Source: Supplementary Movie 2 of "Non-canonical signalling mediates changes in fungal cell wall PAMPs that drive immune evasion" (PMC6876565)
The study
The authors grow the fungal pathogen Candida albicans under different host-like conditions, including with or without enough iron, and test how these affect its cell surface and how innate immune cells respond to it.

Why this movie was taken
It is the second of two example movies of the iron-replete control; two others use iron-limited yeast. Wild-type C. albicans (SC5314) was grown for 5 h in limited-iron medium supplemented with 50 µM FeCl3, then fixed with thimerosal and washed, so the yeast are dead. They were mixed with live bone marrow-derived macrophages from C57BL/6 mice at 3 yeast per macrophage. Single panel, greyscale, apparently transmitted light, with no fluorescent marker described; the microscope was a spinning disk system. Images were taken every 1 min; the movie covers the first 2 h (121 frames). No clock or scale bar is visible in the frames seen. The black side bands are padding.

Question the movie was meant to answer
How do the macrophages interact with the iron-replete yeast over two hours, and how many macrophages, if any, take up yeast, and how many each?

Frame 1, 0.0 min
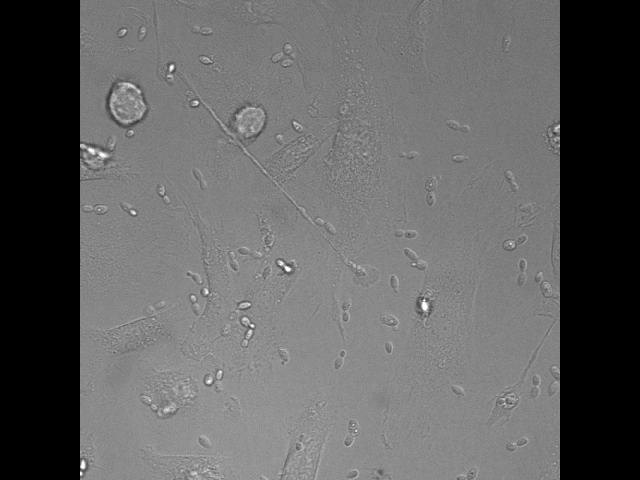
Live mouse macrophages are meeting killed *Candida albicans* yeast here, so all active movement, capture and uptake must come from the macrophages; the yeast can only drift or be carried. In other work, macrophages recognise fungal wall sugars through receptors such as Dectin-1, which binds β-glucan, and mannan-binding lectins. Receptor engagement then drives actin to wrap membrane around the particle and close it into a phagosome. Thimerosal stops growth and hyphal escape, so the movie tests how macrophages respond to the surface the yeast built with ample iron, the baseline for the iron-limited cells.

At this moment most yeast lie free between the macrophages, singly or as mother-bud pairs fixed in mid-division, with no hyphae. The macrophages vary in shape: several are flattened into thin, granular sheets, two are rounded and thick, and one very long, thin process passes beside a rounded cell and ends in a small fan, probably a lamellipodium. A few yeast already touch or overlap macrophages, notably at the edge of a granular cell at lower left. Unlabelled transmitted light cannot separate yeast inside a cell from yeast above or below it, so uptake will have to be judged by whether yeast become enclosed and travel with the macrophage.

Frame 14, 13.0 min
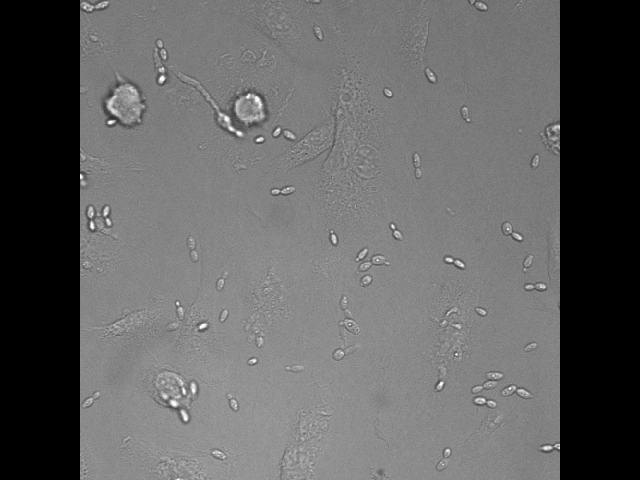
The macrophages are now capturing yeast and drawing them in, while free yeast keep drifting. The long process holds its length until about 9 min, with yeast touching its terminal fan at 6 and 9 min. By 13 min it has collapsed into a short, thick, kinked stump, with bright yeast-like bodies at its tip beside the rounded macrophage. Loss of adhesion at the fan followed by actomyosin contraction would explain so fast a recoil. The process may have reeled in its catch, but ordinary retraction could also have dragged yeast along.

The granular macrophage at lower left rounds up by 4 min and gathers several yeast at its margin. By 13 min some overlap its body while others still protrude, so binding is clear and uptake is likely but incomplete. The rounded macrophage beside the process spreads by 6 min and rounds again by 9, so its shape is reversible. The large upper-left macrophage has a yeast at its lower edge throughout without enclosing it: contact alone does not guarantee rapid engulfment.

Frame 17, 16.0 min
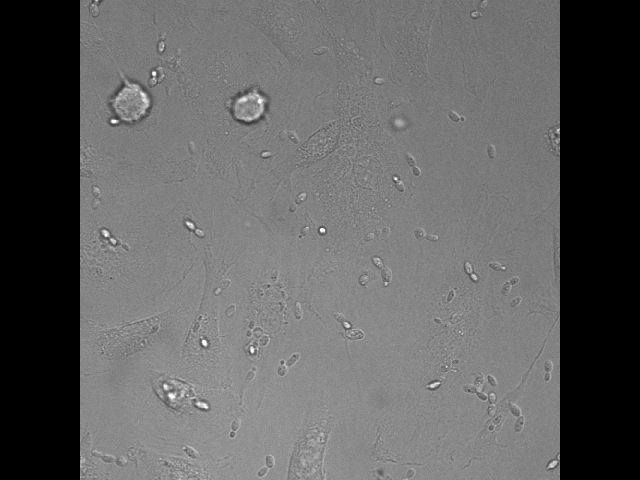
The granular macrophage at lower left is now drawing its bound yeast over or into its body. The yeast bunch at its margin at 14 min, and by 15-16 min several bright bodies lie within its outline while one still protrudes. The cell elongates as this happens, which fits actin-driven engulfment, although closed phagosomes cannot be proved here.

The long process finishes its recoil. Already down to about a third of its length at 13 min, it is a compact body at the opposite end by 14 min and then flattens. A yeast lies free near where its tip had been, so release of at least part of the catch is plausible. The compact body may hold other yeast.

Two thin macrophages between these cells and the centre carry yeast-like bodies. The granular one left of centre shows yeast-sized, low-contrast ovals inside its lower end, sharper at 16 min as the focus shifts toward the substrate. Similar ovals were already there at 11 min, so they were not taken up in this interval and may be internal already. The upper-left macrophage still holds its yeast at the edge without engulfing it.

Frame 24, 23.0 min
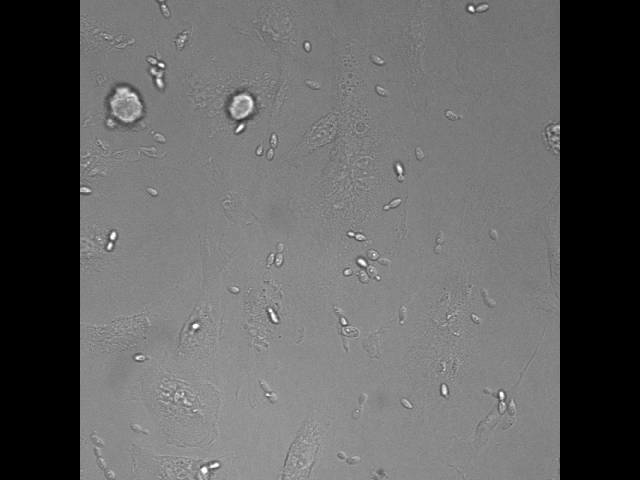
The lower-left macrophage has probably finished engulfing its catch. It still bulges with bright yeast at 17-18 min, then flattens by 20 min, and by 23 min a broad, thin lamella surrounds a central cluster of bodies with no yeast protruding. Respreading after phagosome closure would explain this, as actin and membrane return to the edge. The cluster is now too granular to count yeast.

The tapered macrophage above it shortens while keeping one bright yeast within its outline, which strengthens the case that the yeast is attached or internal. On the granular cell beside it, a yeast that lay at the flank overlaps the margin by 20-21 min and sits over the body at 23 min: recruitment, but not proven uptake.

The central rounded macrophage throws out lobes at 20-21 min, then compacts by 23 min with a yeast at its edge. The upper-left macrophage withdraws its thin process by 18 min. Its edge-bound yeast turns dull by 22-23 min, from either early wrapping or tilting out of focus.

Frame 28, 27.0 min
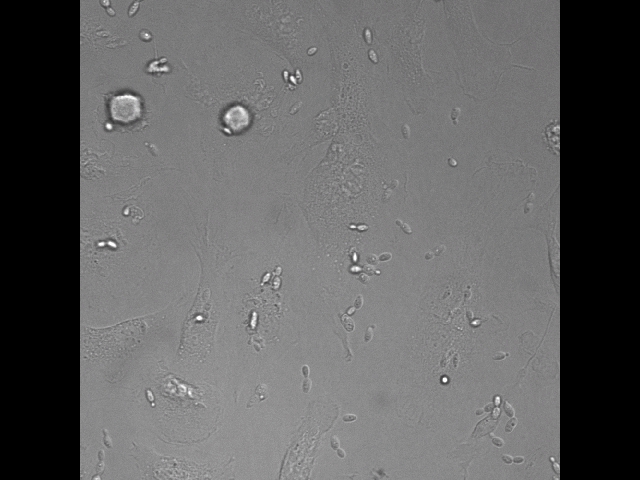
A macrophage near the top is now fishing for yeast with a long, thin process. At 24 min the process passes beside a free group of three yeast and ends in a small fan beyond them. The fan draws back to the yeast by 25 min and they bunch together at 26 min. By 27 min all three have moved toward the cell body by about two diameters of the neighbouring rounded macrophage, held at the tip of the process. Adhesion to the fungal wall followed by actomyosin retraction probably drives this haul; drift alone would not keep the group together on the process. This is capture at a distance, not yet uptake.

The rounded macrophage beside them lobes outward again at 24-25 min, then compacts with its own yeast tucked against its margin. The upper-left macrophage's yeast is bright and protruding again, so its earlier dulling was probably tilt or focus rather than wrapping. The tapered macrophage elongates while its yeast stays within its outline, further supporting attachment or internalisation.

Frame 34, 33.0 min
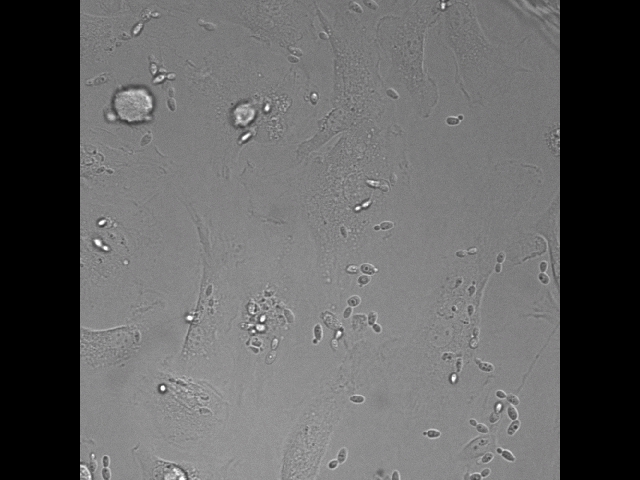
The granular macrophage left of centre is now gathering a large catch. At 27-29 min yeast lie along its flank and both ends; from 30 min they are drawn inward, and by 32-33 min the cell has compacted around a crowded cluster, with some yeast still protruding. Many simultaneous adhesions with actomyosin contraction probably drive this, but closed phagosomes, and therefore a count, remain unproven.

The top macrophage keeps most of its haul. The three yeast separate at 28 min and one comes loose at 29 min, but the other two stay together against the base of its process, almost unmoved, through 33 min. The grip therefore outlasts the pull, which supports adhesion over drift, though neither yeast is enclosed. The loose one travels to the central rounded macrophage and lies at its margin by 32-33 min, so one macrophage's lost catch becomes its neighbour's. That cell still fails to engulf its first yeast, which swings outward end-on at 30-31 min and stays outside. The upper-left macrophage keeps its original yeast bound but loses a second after brief contact.

The lower-left macrophage acquires another yeast at its margin, suggesting continued capture capacity. The tapered cell's bright yeast now sits at its edge, weakening the case for internalisation.

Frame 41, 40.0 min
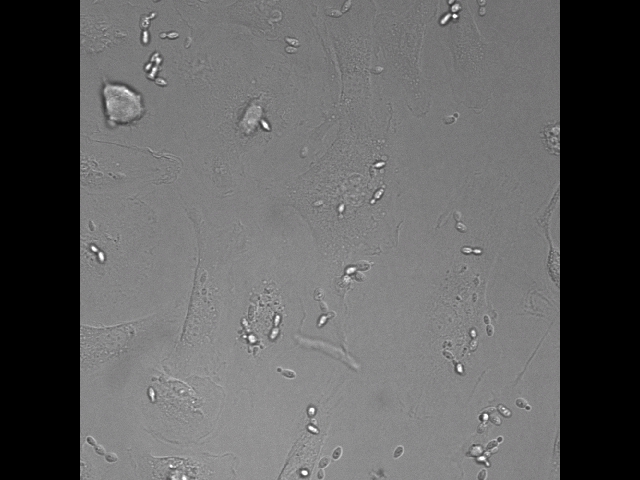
The central rounded macrophage tethers yeast strongly without visibly completing engulfment. At 34 min it holds a yeast on a stalk about one cell length long, and by 35 min the yeast is back at its margin, probably hauled in by actomyosin contraction. The cell then flattens by 38 min and compacts again, with a yeast still protruding. A second yeast over its edge at 35 min disappears, either internalised or lost.

The granular macrophage left of centre rearranges its catch: several yeast shift along its margin and lower end, so many are probably still surface-bound or only partly wrapped. The lower-left macrophage spreads a rounded lamella by 36 min, yet its newest yeast stays near the edge. The spindle-shaped macrophage below centre retracts its process after 36 min and keeps two yeast near its tip.

The upper-left macrophage probably exchanges its yeast. The original one lifts out of focus at 34-35 min and is gone at 36 min, while a different yeast lies free just below the cell. By 37 min that yeast is bound at the lower margin, and by 39 min it sits where the first one was. At 40 min the cell becomes angular and the new yeast is less distinct, which could be wrapping or tilt. The rod entering at 38 min moves bodily and out of focus, so it is not a growing hypha.

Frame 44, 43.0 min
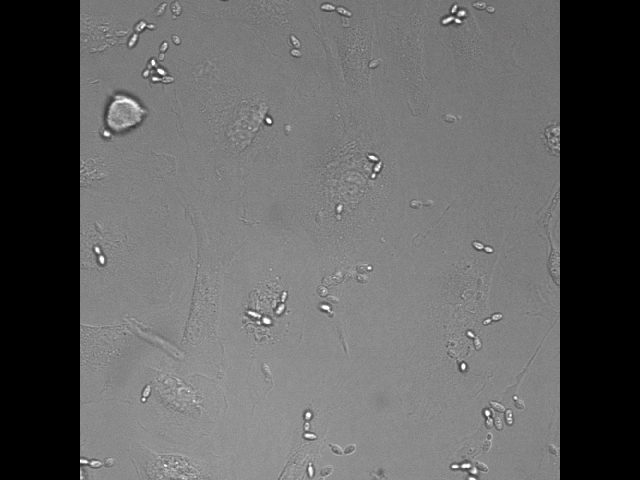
The macrophages are still reshaping around bound yeast without a clear new engulfment. The central rounded macrophage elongates at 41 min, flattens at 42 min and is a thin, granular sheet by 43 min, yet its yeast stays fixed at the margin. Adhesion therefore survives the switch from contraction to spreading, while the phagocytic cup either stalls or never forms fully.

The upper-left macrophage ruffles and changes outline, and its yeast protrudes clearly again from 41 min, so the fading at 40 min was probably tilt or focus rather than wrapping. The broad, thin macrophage to the right of the central one brings two yeast together along its edge, probably by dragging them through cortical actin flow. The granular macrophage left of centre keeps repositioning its catch, so a count is still unsafe.

A mother-bud pair on the flank of the granular macrophage at right turns outward but stays within about a yeast length of it, which fits a tether more than release. The rod drifts past several cells uncaptured.

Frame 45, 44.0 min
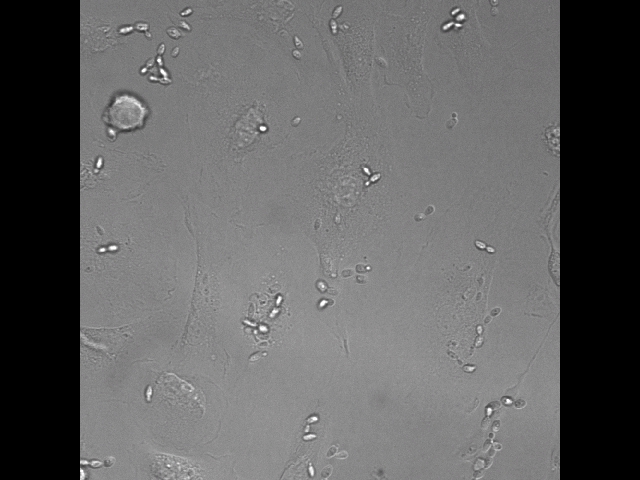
The granular macrophage left of centre is still adding to its catch. A yeast that lay clear of its lower end at 43 min now lies just beneath that margin, which could be recruitment by a thin process or chance drift. Yeast-sized oval outlines show among the bright bodies, and they may be internalised yeast, but a focus change could also have revealed them.

The central macrophage contracts slightly, and its yeast shifts from outside the margin to overlap the body. It is still bright and end-on, so this looks like repositioning, not proven uptake. The lower-left macrophage has a broad, smooth, rounded lamella around an off-centre granular body, yet its newest yeast still sits near the edge: spreading there is not matched by engulfment. The upper-left macrophage rounds up, keeping its yeast at its lower edge.

At lower right, clustered yeast become strung out below a long process, with two at its tip; traction and drift are both possible. The rod drifts onward to the leftmost macrophage, so overlap alone shows no capture.

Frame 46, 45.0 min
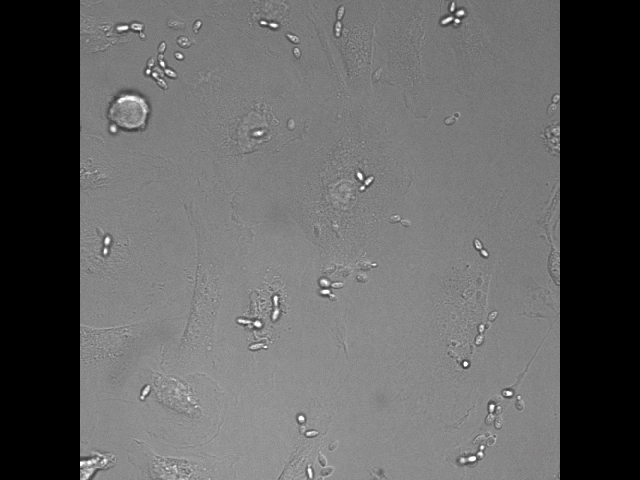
The central macrophage has now carried its long-held yeast from the margin onto the middle of its body. The yeast, end-on at the edge at 44 min, lies flat near the cell centre at 45 min, as the cell spreads into a broader sheet. Inward actin flow coupled to the adhesion would explain this. It is the strongest hint of uptake by this cell so far, though the yeast could equally be riding on its upper surface.

The granular macrophage left of centre draws the yeast below its lower end against its margin, which favours recruitment over drift, while its other yeast reorient without becoming clearly enclosed. At lower right, the long process thickens near its tip and its yeast shift slightly toward the process base, consistent with contraction.

The upper-left macrophage rounds more fully, yet its yeast still protrudes. Its neighbour at the left edge no longer carries the bright yeast seen at 44 min, so that contact was probably lost. The lower-left macrophage still leaves its newest yeast at the edge.

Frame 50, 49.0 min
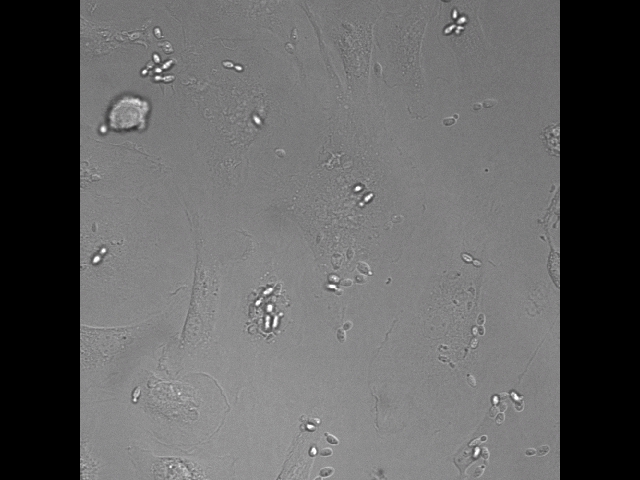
The granular macrophage left of centre now pulls its catch together, giving the strongest evidence of multiple uptake by this cell so far. At 45 min yeast still project from its flank and lower end; by 46-47 min they are drawn inward, and by 49 min the cell is compact, with several bright yeast crowded within its outline and none clearly projecting. Actomyosin contraction with phagosome closure would explain this, but some yeast may lie on top, so I would not count them.

The central macrophage's yeast turns and moves with its thin granular body, reaching the right margin by 49 min as the cell spreads. It remains firmly attached, but my earlier hint of uptake is weakened.

The upper-left macrophage pushes out a lobe at 46-48 min and becomes angular, while its yeast still protrudes: vigorous cortical activity is not completing engulfment. The lower-left cell likewise leaves its newest yeast at the edge. At lower right, the strung-out yeast gather into two groups, the lower overlapping a tapered macrophage, consistent with hauling.

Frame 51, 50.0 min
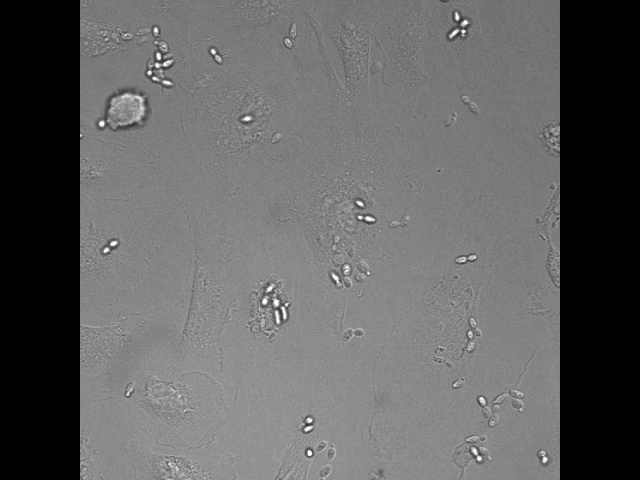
The central macrophage shifts its yeast back from the right margin to the middle of its granular body within a minute, turning it nearly crosswise as the body becomes more compact. The yeast is firmly coupled to a cell that keeps cycling between spreading and contracting, probably by cortical actin flow. Because it has now gone inward, outward and inward again, position over the cell centre is a poor test of uptake here; it could be in a phagosome or riding on the upper surface.

The granular macrophage left of centre stays compact, and its bright yeast shift and tilt largely as a group. This supports shared attachment or internalisation, though one or more still reach the right margin. The upper-left macrophage draws in its lobe and rounds up without enclosing its yeast, and the lower-left cell still holds its newest yeast at the edge.

At lower right, the yeast beside the long process spread apart again, so the earlier gathering was not a sustained haul.

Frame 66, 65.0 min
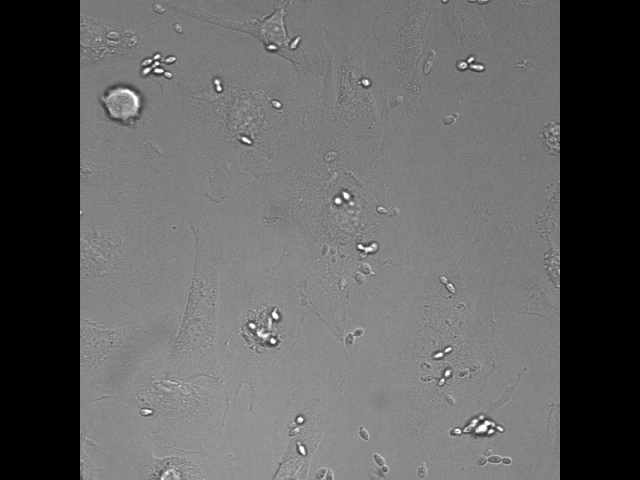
The macrophages are now separating into cells that hold their yeast and one that probably lets go. The upper-left rounded macrophage still has its yeast at 54 min, but at 55 min a yeast lies free just beyond that edge and the cell is bare. Release within a minute, after about 17 min bound, is likelier than uptake. The cell then extends a lobe, ruffles and rounds up, so its motility is intact.

The thin macrophage beside it appears to carry its yeast from mid-body to the left side, then to its lower margin by 58 min, where it stays. That range favours surface transport over a closed phagosome.

At lower right, the small tapered macrophage becomes the centre of a heap. The yeast that lay along its long process join those on its body by 55 min and form a dense pile by 65 min, while the process thickens and shortens. Hauling toward the cell body would explain this, so I dismissed it too early, though yeast sticking to each other may contribute.

The granular macrophage elongates at 55 min, then rounds with its yeast crowded inside its outline through 65 min, strengthening the case for multiple uptake. A macrophage at the top contracts into an angular body with yeast at its edge.

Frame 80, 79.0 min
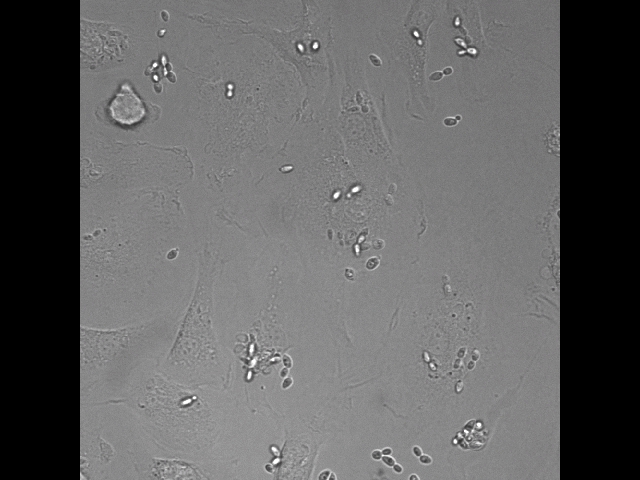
The macrophages keep probing and moving yeast, but capture remains selective. The upper-left rounded macrophage extends toward the neighbouring yeast cluster at 70 min, then retracts by 72 min with the cluster left outside, and protrudes that way again at 79 min. Contact without durable adhesion is likely, so its failure is not for want of motility. The cluster is not simply free: it keeps its place over a small, thin, pointed fan, and a fine thread ran to it earlier, so another macrophage's process probably holds it.

The thin macrophage beside it probably gives up its marginal yeast: by 70 min a yeast sits at the end of a long process from the top macrophage, but that process withdraws by 79 min and leaves it free. The top macrophage's own two yeast now overlie its body.

The lower-left macrophage finally moves its edge-bound yeast over its body, making uptake possible but not proven. At lower right, the heap tightens around a rounded, granular body at the base of the process, probably the tapered macrophage itself.

The granular macrophage respreads and gains three yeast along its flank, perhaps hauled in. Several yeast now protrude again, so my 65 min case for multiple uptake was too strong.

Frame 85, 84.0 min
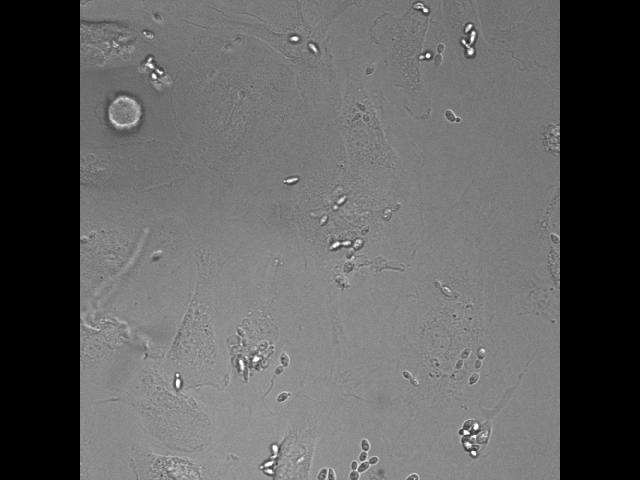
The macrophages still move yeast across their bodies, and several gains from the last interval now look like surface attachment. The lower-left macrophage's yeast shifts from mid-body to the upper margin by 84 min, turning to point outward as it goes, so the possible uptake I noted at 79 min is weakened. Outward carriage on the membrane is likelier than movement inside a phagosome. The granular macrophage at right keeps a mother-bud pair at its edge until 83 min, then the pair lies well clear, suggesting a weak bond.

The granular macrophage left of centre compacts again around its cluster, which is its strongest catch, but of its three flank yeast one drifts off and the others sit just outside. The yeast dropped by the top macrophage's process stays free. A separate mother-bud pair, lying above the thin macrophage, moves toward that cell's long upper arm over 82-84 min, by weak tethering or drift. The upper-left macrophage withdraws its protrusion and rounds up, still bare. The lower-right heap stays consolidated.

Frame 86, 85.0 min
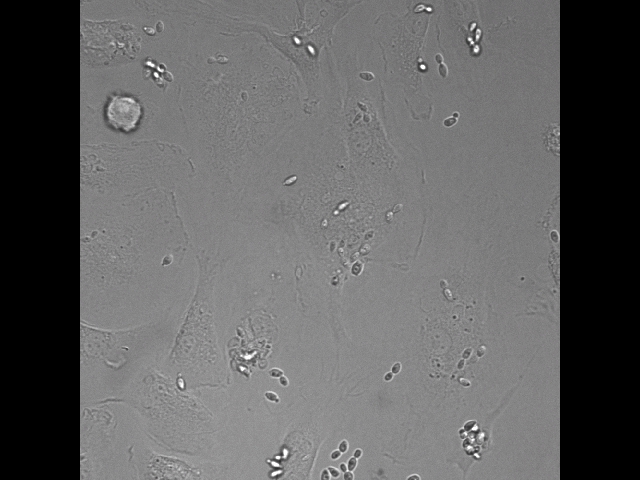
The macrophages hold their yeast through this minute without a new engulfment. The broad central macrophage, the neighbour of the once-rounded thin one, seems to lose the bright row of yeast along its lower margin: by 85 min the same place shows a loose group of duller ovals, and the thick ruffle beside them has gone. A lone yeast outside the cell also dims in the same minute, so the shift of focus toward the substrate is enough to explain the dulling. Flattening of the cell around them is possible but not shown. Its upper pair stays bright.

The top macrophage stays spread in broad, tapered arms with its own two yeast still over its body, a stable attachment. The free mother-bud pair has moved back from its upper arm, which favours drift over tethering. The broad macrophages at the left edge show ruffled lamellar margins; the rod that overlapped the leftmost one is gone, confirming that it was not held.

The bare rounded macrophage has a rough, ruffling edge but still leaves the nearby yeast cluster outside. The pair released by the granular macrophage at right drifts farther off, supporting a weak bond. The granular macrophage left of centre keeps its compact cluster.

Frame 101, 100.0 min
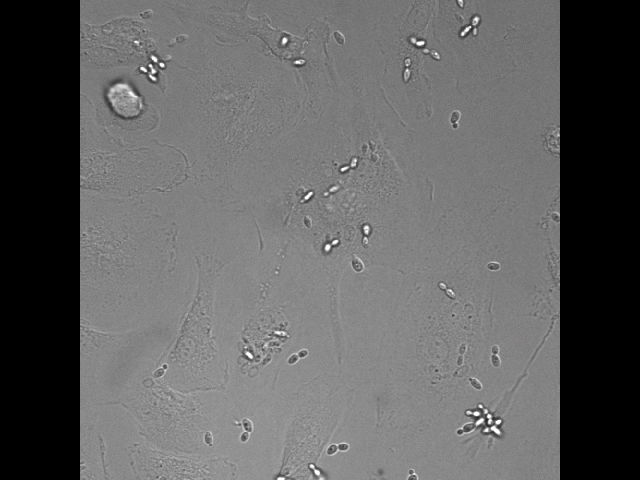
The upper-left rounded macrophage keeps a thin lamella on the substrate while its body stays thick. The lamella has shown beside it on and off since about an hour, is clear again at 88 min, and by 100 min reaches round its lower side below an elongating cell body. Actin-driven protrusion with new adhesion would explain this, though the lamella could belong to a cell beneath. The cell remains bare and leaves the nearby yeast outside.

The broad central macrophage adds to its catch. A mother-bud pair lying off its right side at 85-87 min is bound at its upper right margin by 89-91 min and is then carried round the periphery toward the top by 100 min. Its other yeast also stand out as separate bright pairs that turn and shift, which favours surface carriage. A lone yeast to its left reaches its margin by 100 min, beside a short process, which suggests another capture.

At lower right, the tapered macrophage's process extends long and thin again and the heap opens into a rosette over the cell's other end, a fan with fine spikes. The tight mass was therefore a temporary grouping, not engulfment. The lower-left macrophage's yeast ends outside its edge, near the tapered neighbour, further weakening uptake. The granular macrophage left of centre remains the best candidate for multiple uptake, still uncountable.

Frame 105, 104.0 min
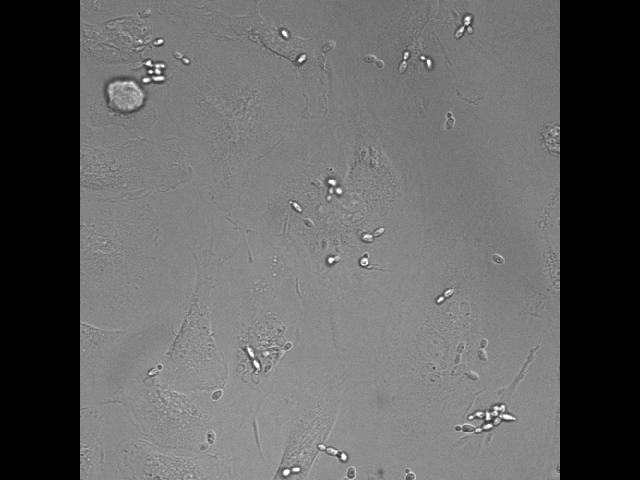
The macrophages keep binding and repositioning yeast, and the granular one left of centre probably adds to its catch. A mother-bud pair lying clear of its right flank at 100 min reaches the margin over the next few minutes, and at 104 min it overlaps the edge. Meanwhile two bright yeast, on opposite sides of the body, come to lie end to end. Such travel within the outline fits either phagosome transport or surface flow, so it adds no secure count.

The central macrophage gathers its upper yeast from a loose line into a tight group by 103 min. Below it, a flat-lying yeast tips end-on, with a thin strand beside it at 104 min, probably a tether.

The upper-left macrophage ruffles at 101 min, then compacts, still thick and bare, while the thin lamella stays around its lower side. The body has therefore not spread, whether the lamella is its own or belongs to a cell beneath. The nearby yeast cluster rearranges at its edge without engulfment.

At lower right, the long process shortens from its far end while the rosette flattens into rows, again arguing against uptake.

